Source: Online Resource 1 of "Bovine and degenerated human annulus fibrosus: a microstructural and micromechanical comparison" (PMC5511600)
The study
The authors cut strips of annulus fibrosus, the collagen-rich outer ring of the intervertebral disc, from cow tail discs and from degenerated human discs removed at surgery. They stretch them in a motorised rig under a microscope and compare structure and micromechanics.

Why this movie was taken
It is one of three examples of a region where two lamellae (sheets of collagen fibre bundles) cross, here in a cow tail strip imaged along the disc radius. The grey signal is label-free second harmonic generation from collagen fibres. Left: image alone. Right: same image, later overlaid with a colour map of maximum shear strain (%, colour bar at right) computed by tracking 13 x 17 elements. Strain is applied horizontally in 1% steps from 0 to 6%; the 7 frames appear to be these steps, not regular time points. Each image took about 20 s. Scale bar 100 µm.

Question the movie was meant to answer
How do the collagen fibres and the two lamellae deform as the strip is stretched, and how is shear distributed across the field?

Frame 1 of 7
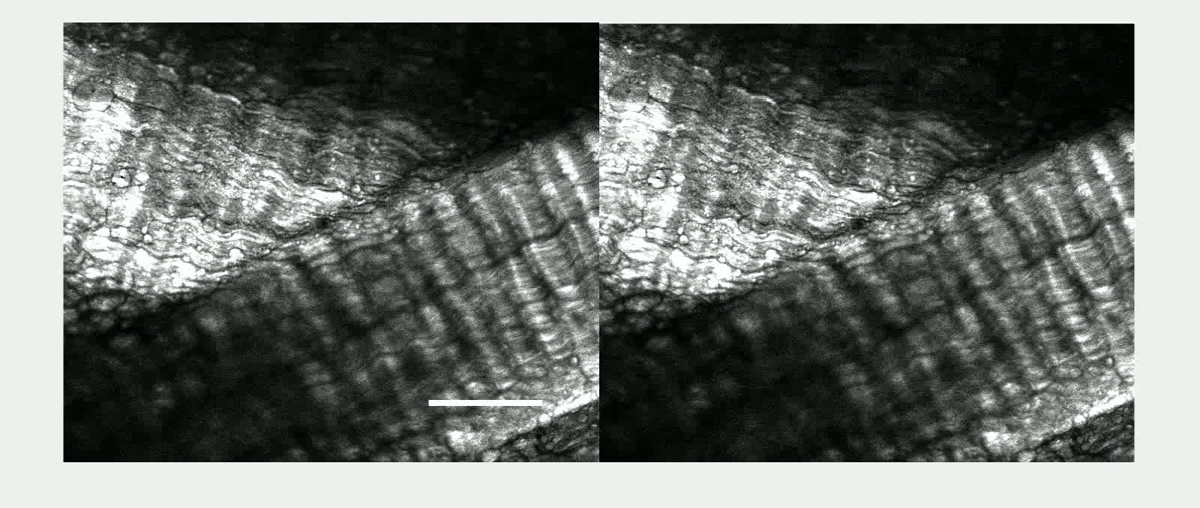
The annulus fibrosus resists disc bulging, bending and twisting with stacked lamellae, whose collagen I-rich bundles run at alternating angles in a hydrated proteoglycan matrix maintained by sparse cells. In other studies, unloaded bundles carry a planar wave, or crimp, that straightens at low force before the fibrils themselves bear much load. Between lamellae lies a thin matrix of elastin, proteoglycans and collagen cross-bridges, which links the sheets and may let them shear.

Here the strip is presumably at 0% strain, and its collagen is relaxed. The lower lamella runs obliquely to the coming stretch, roughly 20° to one side, and regular bands about 30 µm apart cross its fibres; these are probably crimps in register across neighbouring bundles, since second harmonic signal varies with fibril orientation. A narrow dark cleft divides its bundles lengthwise. The upper lamella's fibres undulate more finely and slope about 17° to the other side of the stretch direction, tapering against a dark seam where the two sheets meet. That seam generates little signal, consistent with matrix poor in aligned fibrillar collagen, although dark regions elsewhere may simply lie out of focus or generate weak signal.

Stretching will test whether the tissue extends by uncrimping, fibre rotation, or sliding between bundles or lamellae, and where shear concentrates. No strain is mapped yet, so this is the reference state.

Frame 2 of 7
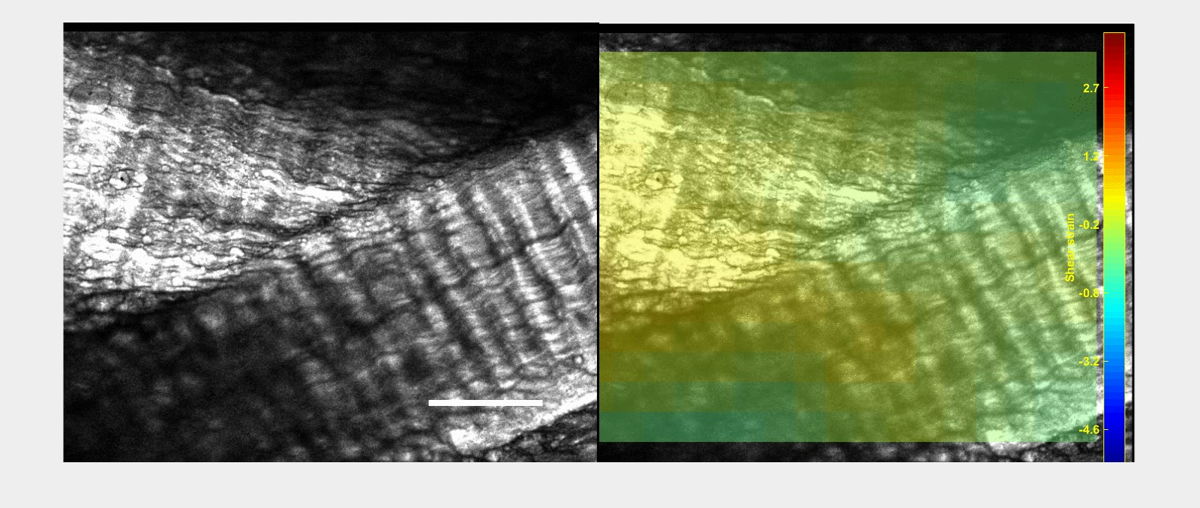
With this first step, presumably 1% strain, the annulus takes up slack by beginning to swing and straighten the upper lamella's fibres. Their fine undulations start to flatten, and their average course turns from about 17° to about 14° off the stretch direction, consistent with early uncrimping plus rotation. The lower lamella shares the extension: landmarks in both sheets separate by roughly 1% along the stretch. However, it keeps its regular crimp bands and its lengthwise cleft, so any uncrimping there is slight. Since the two sheets slope by similar angles on opposite sides of the pull, orientation alone does not explain why only the upper one visibly straightens; their different crimp or local coupling may. The lower lamella also brightens by about a fifth, which a small focal shift could do as well as fibre reorientation.

The first shear map is weak and patchy, within about 1% of zero. It is slightly positive toward the left and slightly negative near the upper right, with some values perhaps close to tracking noise. No continuous band follows the seam, and the lamellae stay in contact. At this strain they deform together, with no sign of sliding localised in the interlamellar matrix.

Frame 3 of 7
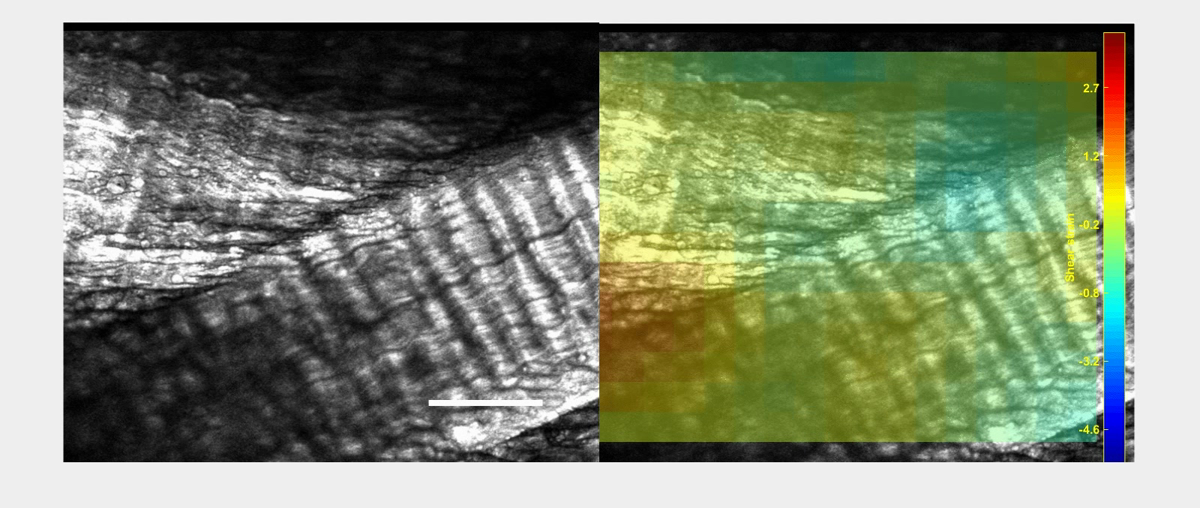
The second step, presumably 2% strain, engages the upper lamella unevenly. Its bundles beside the seam pull from a wavy, beaded course into straight, nearly parallel cords along the stretch, while fibres deeper in the lamella still undulate but turn further toward the pull, now about 10° off it on average. Uncrimping was therefore far from complete at the last step. The same lamella narrows by about 1–2% across most of its depth, and by 3–4% where the new cords and the seam are included. That is more than a 1% extension would give in a simple elastic solid, but stretched skin likewise contracts about twice as much as it extends while losing volume (PMC11336155). Straightening bundles probably pack together and may squeeze out water.

The lower lamella lengthens along the stretch at least as much as the upper one, yet keeps its crimp bands, so its oblique fibres still have slack. Shear is now more heterogeneous: positive on the left, below the straightened cords, and negative around the far end of the seam, both under 2%. This fits lamellae of different orientation deforming unequally, but the positive patch overlies dim tissue where tracking is less certain. No gap or continuous slip band opens along the seam.

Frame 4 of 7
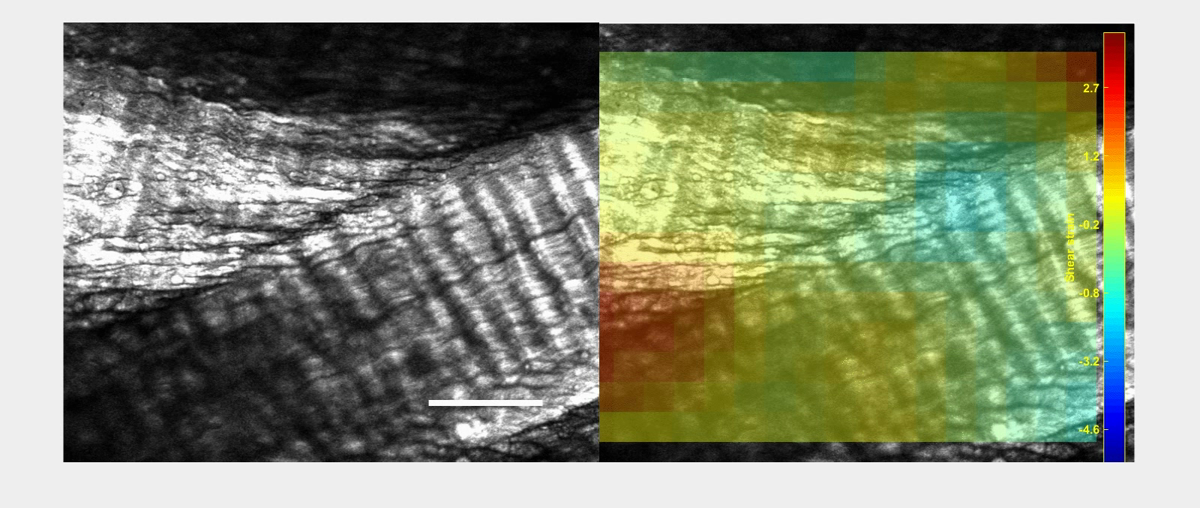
At presumably 3% strain, straightening and rotation spread deeper into the upper lamella. Fibres that still undulated at the last step now lie flatter, on average about 7° from the stretch, bringing more bundles close to carrying tension. Small landmarks there separate along the stretch by only about 0.5% and draw together across it by about 1–2%, so the bundles continue to pack. The lamella's second harmonic signal rises by about a fifth. Better fibril alignment would do this, but the signal had dipped at the previous step while the lower lamella brightened, so a shift in focal depth is at least as likely.

The lower lamella keeps its regular bands at nearly the same spacing, so most of its crimp probably remains in reserve.

Positive shear strengthens where it began, from the lowest straightened cords across the seam into dim tissue, reaching nearly 2%. Negative shear at the seam's far end is similar in size but barely deeper than before. Their persistence favours real unequal deformation over noise, although tracking in dim tissue remains uncertain. The seam stays closed, without a continuous slip band.

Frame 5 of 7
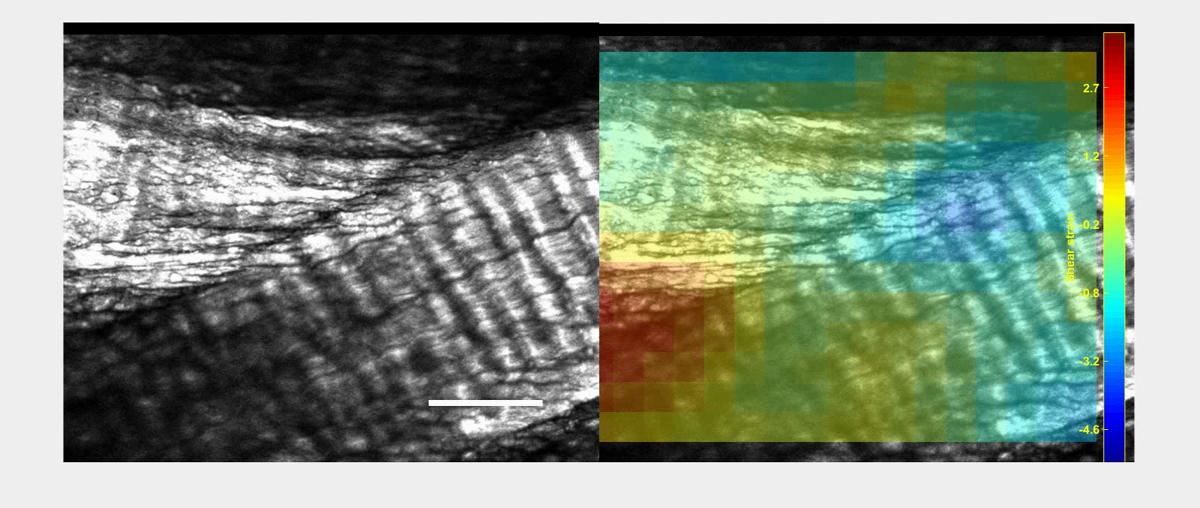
At presumably 4% strain, the upper lamella gathers and turns its bundles more than it lengthens. Landmarks there separate by about 0.5% along the stretch but move about 2–3% closer across it, and the fibres now average only about 4–5° from the pull. Most visible undulations have flattened, although faint waves persist in the deeper part, so fibre recruitment remains staggered. Water loss could accompany the packing, but tissue moving out of the imaging plane could contribute too.

The lower lamella lengthens more in this step, by about 1.3% along the stretch, while its crimp bands survive. Its extension therefore does not require visible loss of the bands; slight uncrimping or sliding between fibrils could supply it. The mismatch between the two sheets probably explains the strongest change: negative shear at the seam's far end deepens from about −1.7% to −3% and spreads into the banded bundles. The positive patch below the cords scarcely grows, staying near 2%, and much of the dim upper corner changes from positive to slightly negative, as unstable tracking there would give.

The seam stays closed. The elements, about 25 µm across, are too coarse to isolate the thin interlamellar matrix, but fibre texture on its two sides shows no clear offset along it beyond about 2 µm.

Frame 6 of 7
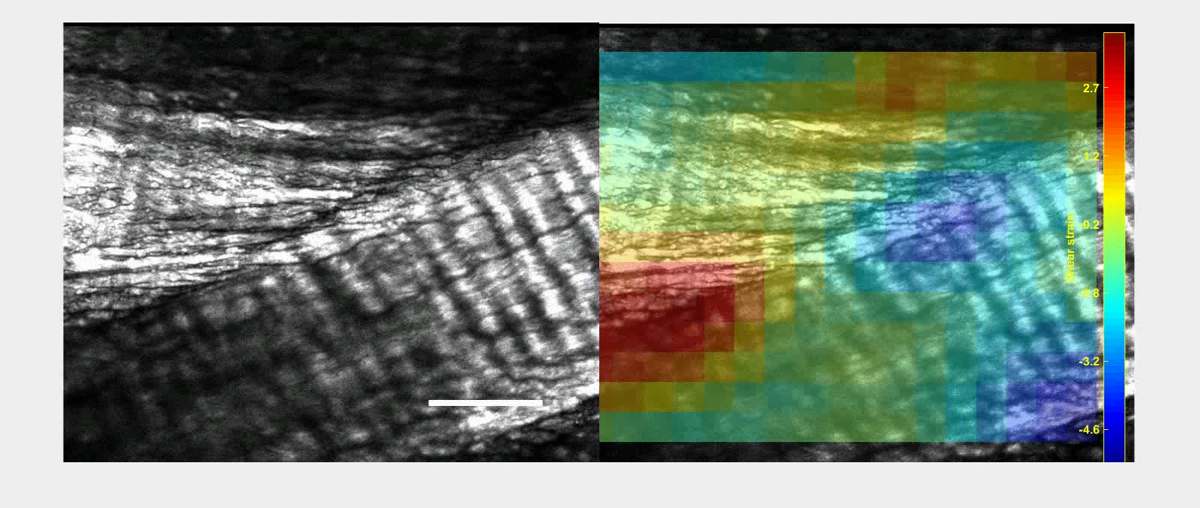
At presumably 5% strain, the annulus still extends while drawing its two lamellae together. The upper lamella's landmarks separate by about 0.5% along the stretch and close by about 2–3% across it, sinking toward the seam while the adjacent lower lamella moves up to meet them. The cords beside the seam, already straight, tilt a degree or two toward the seam's own direction, in the same sense as the fibres deeper in the lamella are turning. Much of the sheet therefore swings as a unit, and neighbouring tissue probably steers it as well as the pull. The lower lamella again lengthens more, by about 1.4% along the stretch, yet keeps its crimp bands. The upper lamella's signal dips here although its fibres are better aligned, so brightness is an unreliable guide to recruitment.

Positive shear now extends along the cords and seam to about 3% while retreating from the dimmest tissue, which weakens the noise explanation. Negative shear reaches nearly −4% at the seam's far end. A second focus deepens sharply near the lower lamella's far edge, to about −4 to −5%, suggesting that bundles may also shear past one another there or against the next sheet. The seam stays closed, with no continuous slip band.

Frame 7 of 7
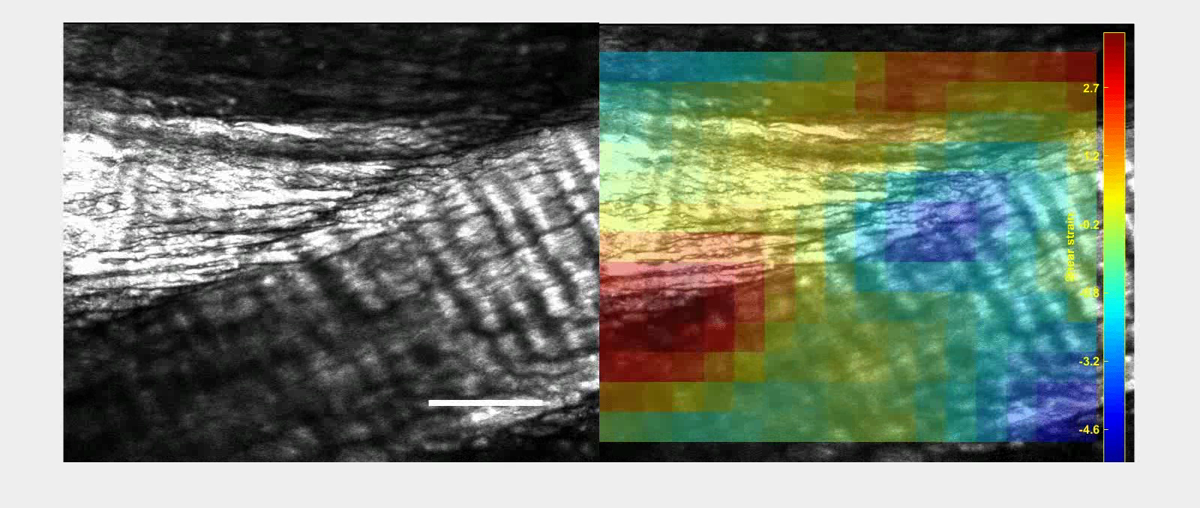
At presumably 6% strain, the annulus has turned most of the upper lamella's fibres into the line of pull, bringing their average course from about 17° off the stretch at the start to within about a degree of it, without sliding apart at the seam. Its landmarks separate by about 1% along the stretch and close by about 2% across it, so bundle packing continues. Its second harmonic signal recovers from the previous dip, while the lower lamella dims. Better fibril alignment could add to the rise, but opposite changes in the two sheets suggest a shift or tilt relative to the focal plane. Small kinks remain near the upper lamella's outer edge, so recruitment is incomplete.

The lower lamella keeps its crimp bands to the end, but they are not fixed: along its fibres they stand about 3% farther apart than at rest. The sheet has therefore stretched while holding much of its crimp in reserve. Positive shear below the cords grows to about 3.5%, whereas the two negative foci hold nearly the same depth, consistent with mismatch between and within lamellae. The dim upper corner turns positive again, by roughly 1–2%, though tracking there remains weak. The seam stays closed. Fibre texture across it still shows offsets of only about 2 µm, no larger than at lines within either sheet, so any slip in this plane is small.

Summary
The annulus combines collagen bundles of different orientation and crimp, so its lamellae answer the same pull differently. At presumed 0% strain (frame 1), the upper lamella carried fine undulations and sloped about 17° from the stretch, while the oblique lower lamella carried regular bands, probably registered crimp. At 1–2% (frames 2–3), the upper lamella began to turn and straighten, and its bundles beside the seam became nearly parallel cords. At 3–4% (frames 4–5), straightening spread deeper and the bundles kept packing together. By 5–6% (frames 6–7), most upper fibres lay along the pull and the lamella was clearly narrower, yet small kinks persisted near its outer edge. The lower lamella kept its bands throughout, but it lengthened along the stretch by nearly 6%, more than the upper lamella's roughly 4%. Shear grew from weak and patchy into a positive region below the cords and two negative foci, one at the seam's far end and one near the lower lamella's far edge. The seam never visibly opened. Load and fibril stretch were not shown, and strain is inferred from frame order, although the average extension across the field agrees with 1% steps.

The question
The movie answers this partly. Fibre deformation is clearest: the upper lamella rotates toward the stretch, straightens and gathers its bundles (frames 1–7), while the lower lamella lengthens without losing its crimp bands. Shear is heterogeneous, and its main regions grow in place (frames 3–7), reaching nearly −4% at the seam's far end, about −4 to −5% at the far edge and about 3.5% on the positive side. It spreads across bundles and seam without a continuous slip band. Texture on the two sides of the seam stays matched to about 2 µm along it, favouring unequal deformation of connected lamellae over gross sliding. However, the strain map itself is too coarse for the thin seam, tracking in dim tissue is uncertain, and a single plane misses out-of-plane motion.

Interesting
First, the upper lamella narrows by about 11–14% over about 6% applied stretch, two to three times its own extension. Fibre rotation and packing with water expulsion could explain this, as could tissue leaving the plane. A fitted model of the annulus gives an axial Poisson's ratio above 1 (PMC7653951), and stretched skin contracts strongly while losing volume (PMC11336155). The narrowing is fairly certain, its cause is not. Three-dimensional stacks during stretch would measure volume change, and varying bath osmolarity or holding time would test water flow.

Second, the lower lamella's bands persist in register although their spacing along the fibres grows by about 3%. Cross-links or matrix between bundles may hold their crimp in phase, while slight uncrimping or sliding between fibrils supplies the length. The persistence is clear, the explanation is a guess. Stretching along this lamella's own fibres would test its reserve, and digesting elastin or proteoglycans would test coupling.

Third, shear takes opposite signs toward the seam's two ends. The upper lamella swings as it tapers against its neighbour, so the seam may transfer load unevenly. Confidence is moderate, because the positive patch lies largely in dim tissue. Photobleached lines across the seam, tracked at finer resolution, would separate distributed shear from micrometre-scale slip.

